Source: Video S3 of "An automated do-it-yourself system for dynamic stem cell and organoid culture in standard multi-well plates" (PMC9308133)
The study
The authors build a plate lid and microfluidic modules that exchange culture medium automatically on a microscope stage, and use them to give timed stimuli to mouse embryonic stem cells and to gastruloids (3D aggregates of these cells that model early development).

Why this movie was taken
It is an example from the experiments varying the length of Wnt pathway activation by Chiron (Chir, a GSK3 inhibitor). One gastruloid, made from Sox1-GFP:Brachyury-mCherry mouse embryonic stem cells, sits in a 3,000 µm hydrogel microwell. It was about 48 h old when automated culture began and received a 24-h Chir pulse, with medium exchanged every 4 h. Single panel, transmitted light (DIA) only; neither reporter is shown. The caption states a 32-h recording at one image per 4 h; repeated frames are expected and no clock is printed. The caption gives the scale bar as 25 µm, but this may be an error for 250 µm, as in the other gastruloid images.

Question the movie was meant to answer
What do the size, shape, outline and position of a single gastruloid look like over time during automated stimulation?

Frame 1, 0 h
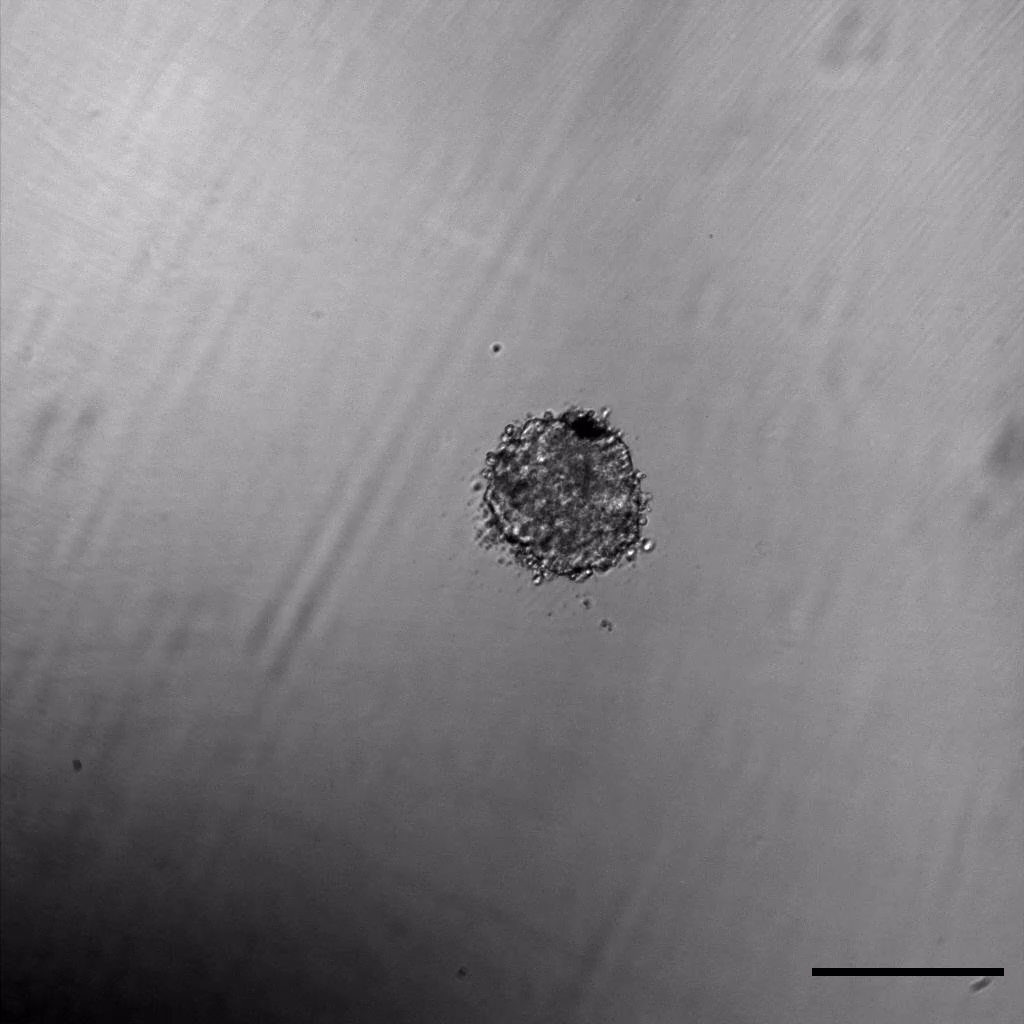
The gastruloid is a ball of mouse embryonic stem cells held together by cadherin adhesion and sitting loose in its hydrogel microwell, with no extraembryonic tissue to pattern it. In other gastruloid work, cells at about 48 h have left naive pluripotency for an epiblast-like state. Chiron then blocks GSK3, so β-catenin escapes degradation and switches on Wnt targets, including Brachyury. How Brachyury polarises varies: some lines already express it off-centre at 48 h, before Chiron (PMC11607688), while others express it evenly at 72 h and gather it at one pole by 96 h (PMC9033300). Elongation follows from that pole. The experiment varies how long Wnt stays active; here the pulse lasts 24 h, with medium renewed every 4 h. With both reporters unseen, only growth and form can be judged, not cell fate.

At the start, the cells form one compact, nearly spherical aggregate with no bud or long axis, so no morphological axis is evident. It spans slightly less than the scale bar, roughly 200–215 µm if the bar is 250 µm, just above the 150–200 µm usual at 48 h (PMC4692741); 25 µm would make the whole aggregate about as wide as one or two cells. Rounded cells stud its surface and a few bodies lie free nearby, probably poorly integrated or dying cells shed from the aggregate. The opaque patch at one edge could be a dead-cell clump or adhering debris; it does not by itself indicate a pole.

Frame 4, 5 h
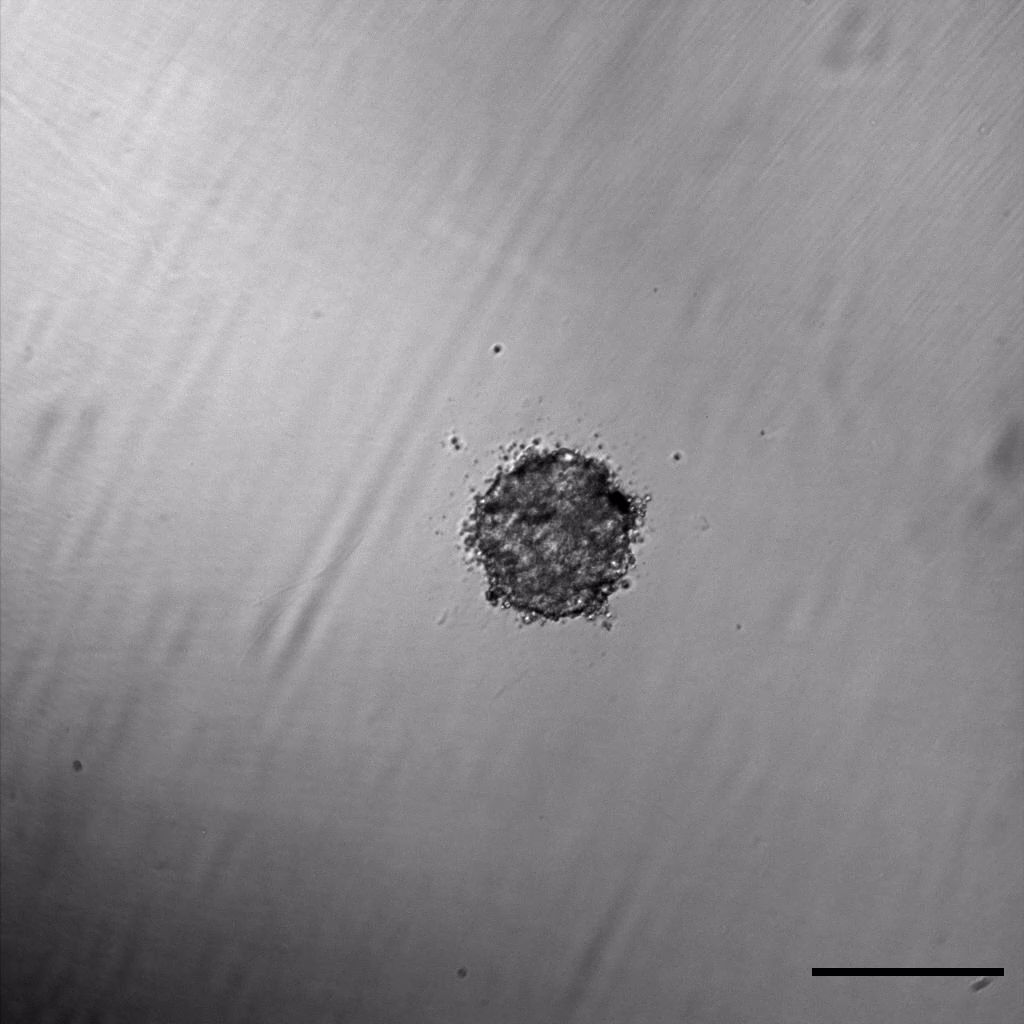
The gastruloid stays a compact, nearly round ball, so about 4 h into the recording its cells have made no bud or long axis. This early in a 24-h pulse that is expected: β-catenin is probably building up and Wnt targets beginning to respond, but this cannot be seen without the reporters.

The aggregate has moved roughly a quarter of its diameter, about 50 µm if the bar is 250 µm, while a nearby particle and the gel marks stayed put, so the stage did not drift. The opaque patch has swung about 45° around the rim, so it is attached and the whole body has probably turned. Flow from a medium exchange is the likeliest cause, rather than crawling.

Diameter is almost unchanged; any proliferation may be offset by compaction or cell loss. More small bodies surround the aggregate, consistent with continued shedding, though flow could have redistributed earlier debris. The darker interior could reflect focus or lighting as well as tighter packing.

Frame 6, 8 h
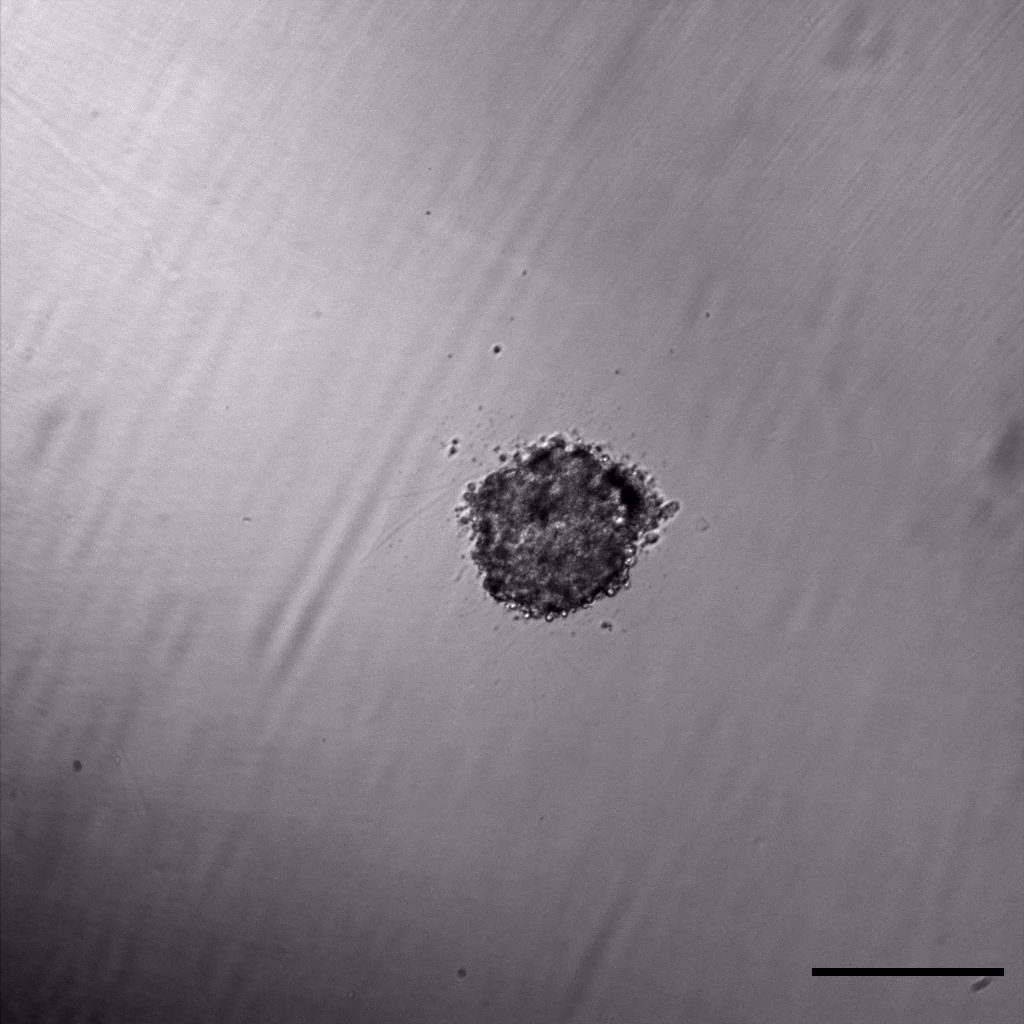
The gastruloid stays one rounded mass under Chiron and widens slightly, but not evenly enough to show growth. Its compact body is perhaps 6–8% wider along the line running through the opaque patch and hardly larger across it. Mouse embryonic stem cells dividing about every 12 h would add about 8% in all directions in 4 h, so loosening surface cells, tilt or focus could account for much of the change.

The clearest change is local. Loose, rounded cells now project as a small, ragged cone beyond the opaque patch, which has become longer and lies between them and the compact body. These cells may be dying and extruded, or shed cells sticking back onto the aggregate. Their bead-like, poorly packed look argues against a cohesive elongating pole, and elongation would be early during the pulse, but Brachyury is not shown.

The aggregate has barely moved and the patch keeps its orientation, while some free bodies have changed position. If medium was exchanged in this interval, that exchange did not displace the gastruloid as the earlier one may have done.

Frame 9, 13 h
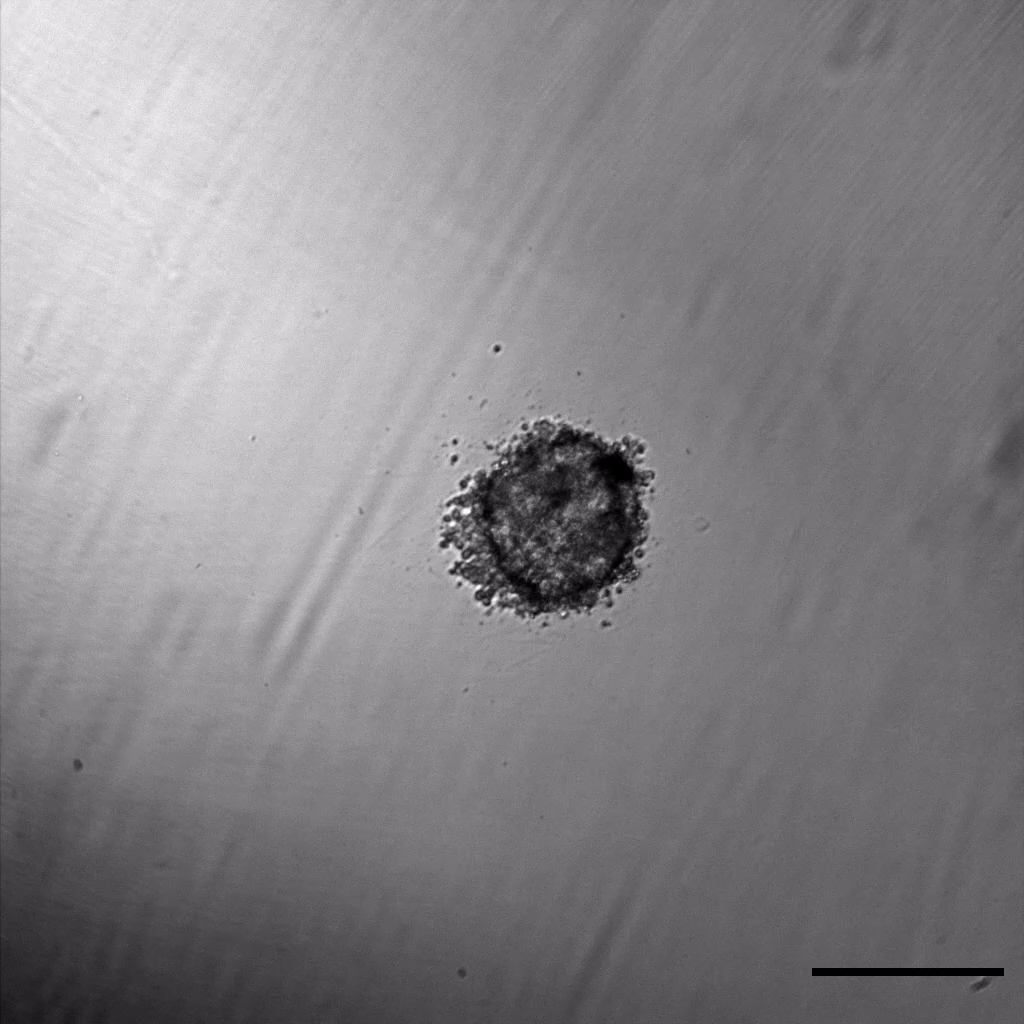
The gastruloid is separating into a compact core and a looser coat of cells. The core now has a smoother, better-defined edge, while rounded, bead-like cells surround most of it. They are thickest on the side roughly opposite the opaque patch, where the coat reaches about 50 µm if the bar is 250 µm. The core itself is no wider than before, so the growth suggested at 8 h is not sustained there; the whole outline is broader mainly because of loose cells.

The core is probably tightening its cell–cell contacts and excluding dying or weakly adhesive cells. Chiron could also be loosening surface cells through an early EMT-like response, but shape alone cannot show this. A slight turn, suggested by the patch shifting about 10–15° around the rim, may have exposed loose cells previously underneath.

The ragged cone by the patch is no longer distinct, which argues further against an elongating pole. The lopsided coat is not evidence of an axis either, since the core remains round.

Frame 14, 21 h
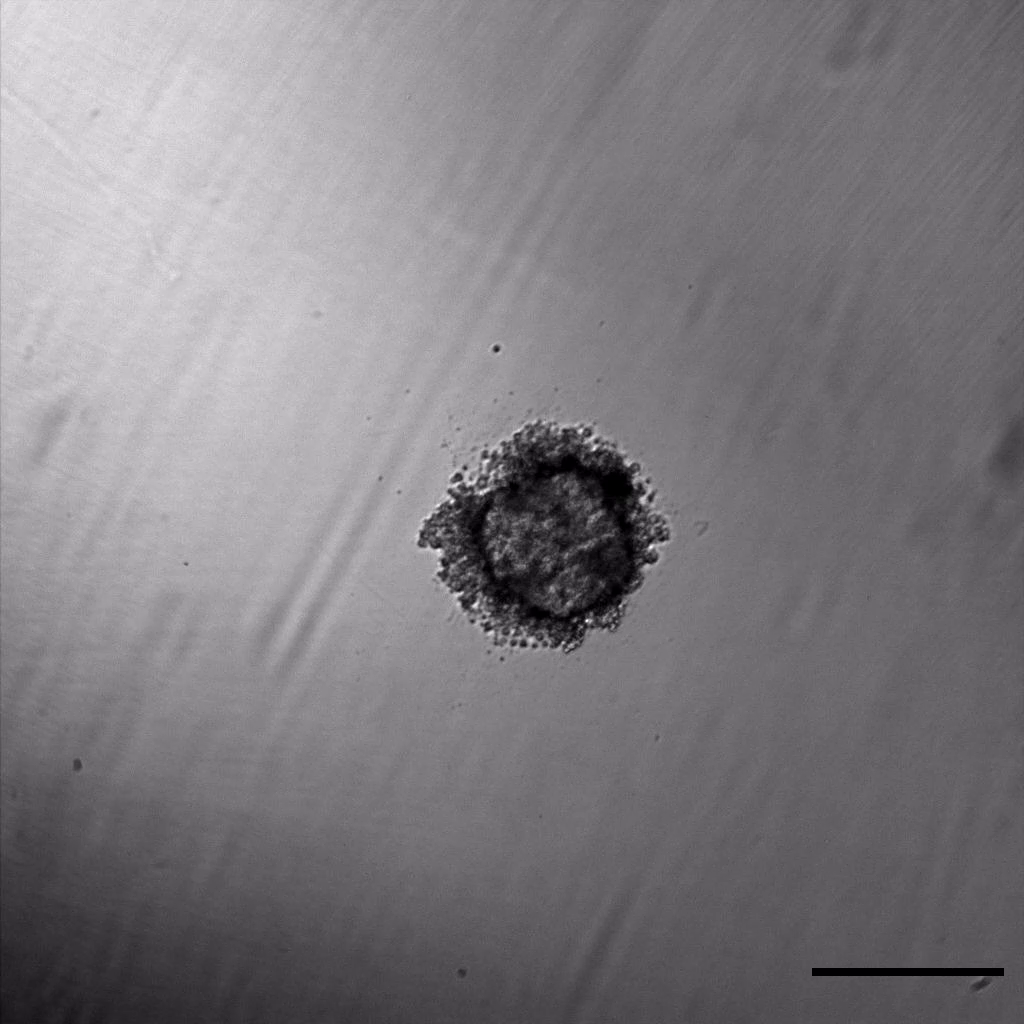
The gastruloid's coat is thickening and closing into an almost complete ring while the core stays compact and round. Rounded cells now pack several deep around most of the core. They extend the outline about 10–20%, to roughly 300–330 µm if the bar is 250 µm, while the core remains near 190–200 µm. At a 12-h division cycle, 8 h of growth without loss would widen the core about 15%, so new cells are probably offset by shedding, death or compaction.

The core has shifted about 30 µm, mostly within the last 4 h, while the opaque patch, the outward tuft and about two thirds of the coat's edge stayed nearly in place. The coat therefore thickened on the side the core left, and its edge advanced on the side the core moved toward. Many coat cells probably rest on the gel, or cling only weakly to the core, so that the core slides within them. With almost no turn, rotation is unlikely to have exposed hidden cells. The core is probably still extruding dying or weakly adhesive cells, and living cells loosened by Wnt activation could contribute.

One coat tuft points outward, but the core beneath it has not stretched. No axis is visible near the end of the pulse. The coat remains lopsided: it is about two to three times thicker beneath the tuft than in its thinnest sector, which lies beyond the patch.

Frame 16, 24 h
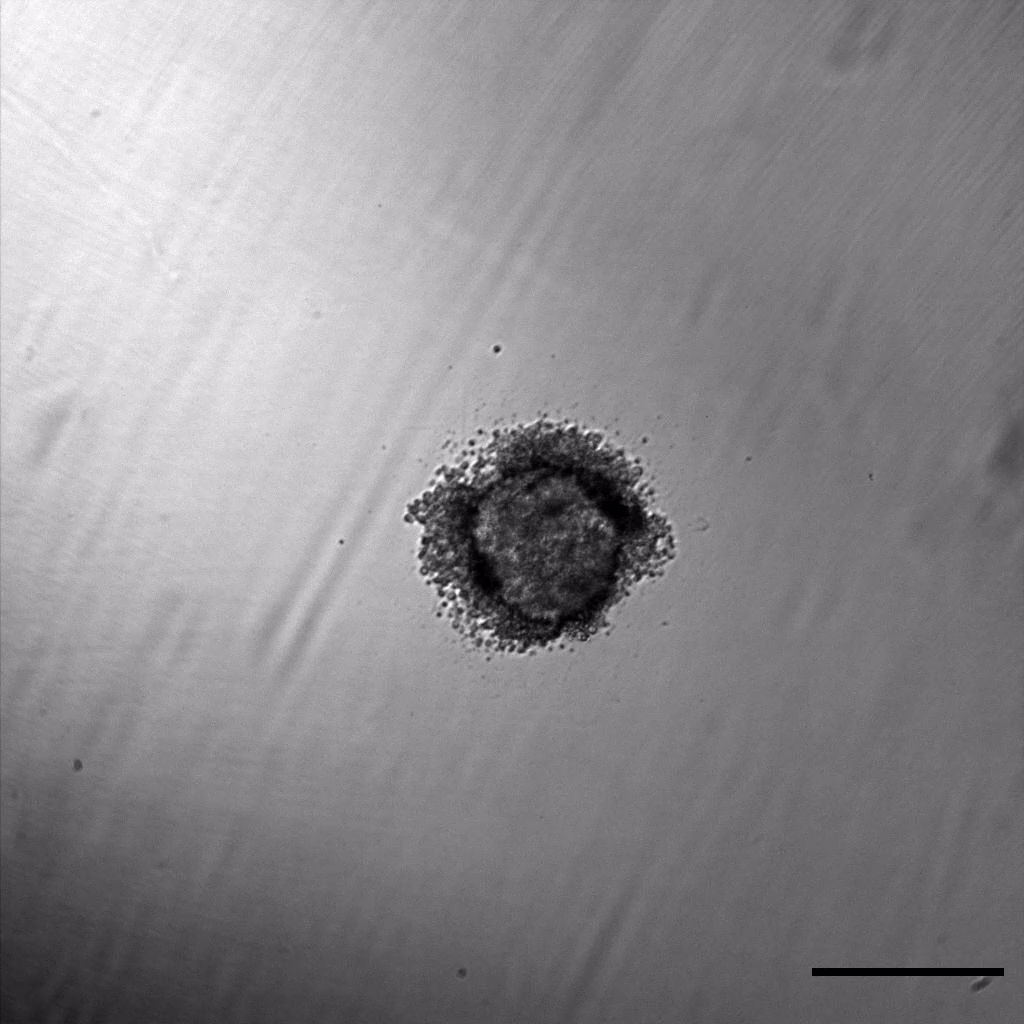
The gastruloid keeps a compact, round core of about 190–200 µm (if the bar is 250 µm) while its coat loosens and spreads. The widest span grows roughly 8%, to about 350 µm, almost entirely through rounded cells at the rim, where more stand apart. Cells made in the core are probably still balanced by shedding, death or compaction; extruded dying cells and living cells loosened by Wnt activation remain indistinguishable.

The opaque patch and coat tufts have turned together by about 10–15°, and nearby free bodies have shifted, which fits gentle flow from a medium exchange. Because coat and core turned as one, most coat cells are attached, which weakens my earlier suggestion that they were settling on the gel. The patch's longer appearance and a dark region on the opposite side could reflect this turn or overlapping cells.

Two opposing tufts widen the outline, but the core has not stretched, so no axis is visible. If Chiron began with the recording, the pulse is ending now, about 72 h into culture; other gastruloids elongate mainly after this point.

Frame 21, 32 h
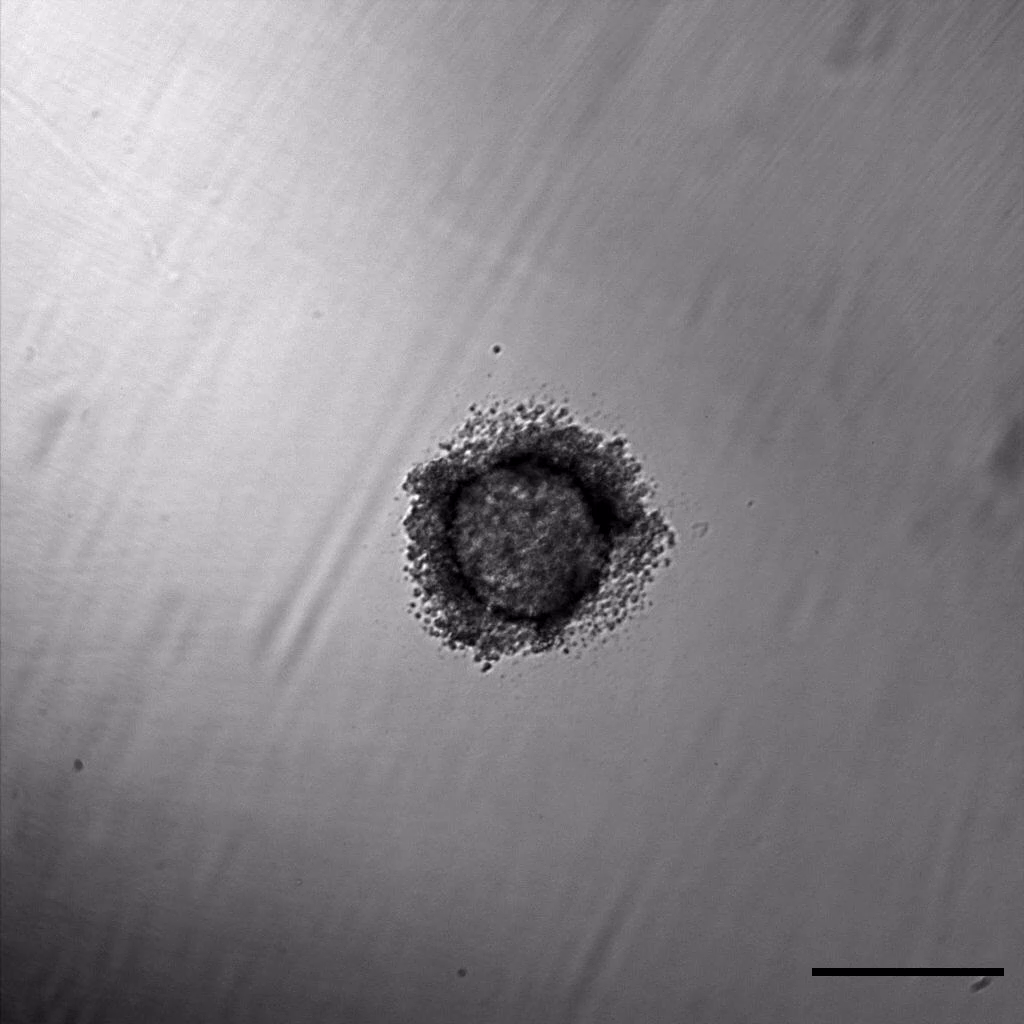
The gastruloid keeps a round core, while its coat fills in to a broad, nearly even halo. The widest span stays near 350 µm (if the bar is 250 µm), and the narrower span grows about 12% to nearly match it. Individually rounded, loosely spaced cells now occupy the thin sector beyond the opaque patch. Almost all of this happened in the first 4 h; over the last 4 h the coat hardly moved or spread. Continued extrusion of dying cells or release of living ones could have supplied the new edge, as could outward spreading of existing coat cells.

The core is about 200 µm across, at most 3–7% wider than before. This is well below what unopposed division over 8 h would give, so loss or compaction probably still offsets growth.

In those first 4 h the core shifted about 20–25 µm away from one tuft whose tip stayed put, along with the coat beside the opaque patch, while the coat on the far side was carried round by about 15°. The halo thus did not move as one rigid body, and some of its cells probably rest on the gel after all, despite my 24 h note.

About 8 h after the presumed end of Chiron, roughly 80 h into culture, no axis has formed. Other gastruloids take on a teardrop shape by about 96 h (PMC9033300), so roundness here does not show failed patterning.

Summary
A gastruloid is an adherent ball of mouse embryonic stem cells without extraembryonic tissue. Chiron blocks GSK3 and so stabilises β-catenin. In other work this Wnt pulse raises Brachyury, which gathers at one pole before elongation, in some lines even before the pulse (PMC11607688). Neither reporter is shown here, so only form can be judged.

If the scale bar is 250 µm, the aggregate began as a compact ball about 210 µm wide, studded with rounded cells. By 4 h it had moved and turned, probably in medium flow, and by 8 h a ragged cone of loose cells had appeared by the opaque patch. By 12 h it had separated into a smooth core and a lopsided coat of rounded cells. The coat nearly encircled the core by 20 h, still unevenly, and spread to about 350 µm at its widest by 24 h. It evened out into a broad halo by 28 h and changed little to 32 h. The core stayed round, near 190–205 µm, so division was probably slow or offset by shedding, death or compaction. No axis formed.

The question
The movie answers this clearly for overall form, within its limits. The outline widened from about 210 to 350 µm (0, 12, 24 and 32 h), almost entirely through loose cells, while the core grew less than 10% after 12 h. Its edge changed from compact and studded to ragged and granular, with tufts most distinct at 16–24 h, and ended nearly round. The core's net shift was roughly 70 µm. It came in steps, about 50 µm by 4 h, then about 30 µm between 16 and 20 h and 25 µm between 24 and 28 h, not all in one direction, and the gastruloid stayed in view through automated exchange. Absolute sizes depend on the uncertain scale bar, though 250 µm fits the 150–200 µm usual at 48 h (PMC4692741). One gastruloid, without reporters or later frames, cannot show whether the 24-h pulse patterned it or how pulse length matters.

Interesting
1. The core nearly held its size while the coat grew. Unopposed 12-h division would nearly double its diameter in 32 h. The core may extrude dying cells, or Wnt may loosen living ones; Chiron does lower E-cadherin in other gastruloids (PMC9033300). I am confident of the core–coat split, but not of its cause. Caspase and viability dyes, EdU, E-cadherin staining and a no-Chiron control would separate these explanations.

2. The coat began lopsided, thickest roughly opposite the opaque patch, and stayed so through the pulse, yet evened out around a round core within 4 h of its presumed end. Early loss of cells may therefore not predict the later axis; my confidence is low from one aggregate. Imaging Brachyury-mCherry to 120 h in many gastruloids, with coat thickness mapped, would test this.

3. Twice, at 16–20 h and 24–28 h, the core moved 20–30 µm while much of the coat on one side stayed put. Some coat cells probably rest on or stick to the gel, and the halo may be partly a flattened skirt; my confidence is moderate. Aggregates that stick to the well and spread are a known failure of gastruloid culture, which is why medium is normally added with enough force to dislodge them (PMC4692741). Gentle automated exchange may lack that force. Confocal side views and a gentle flow pulse would test attachment.

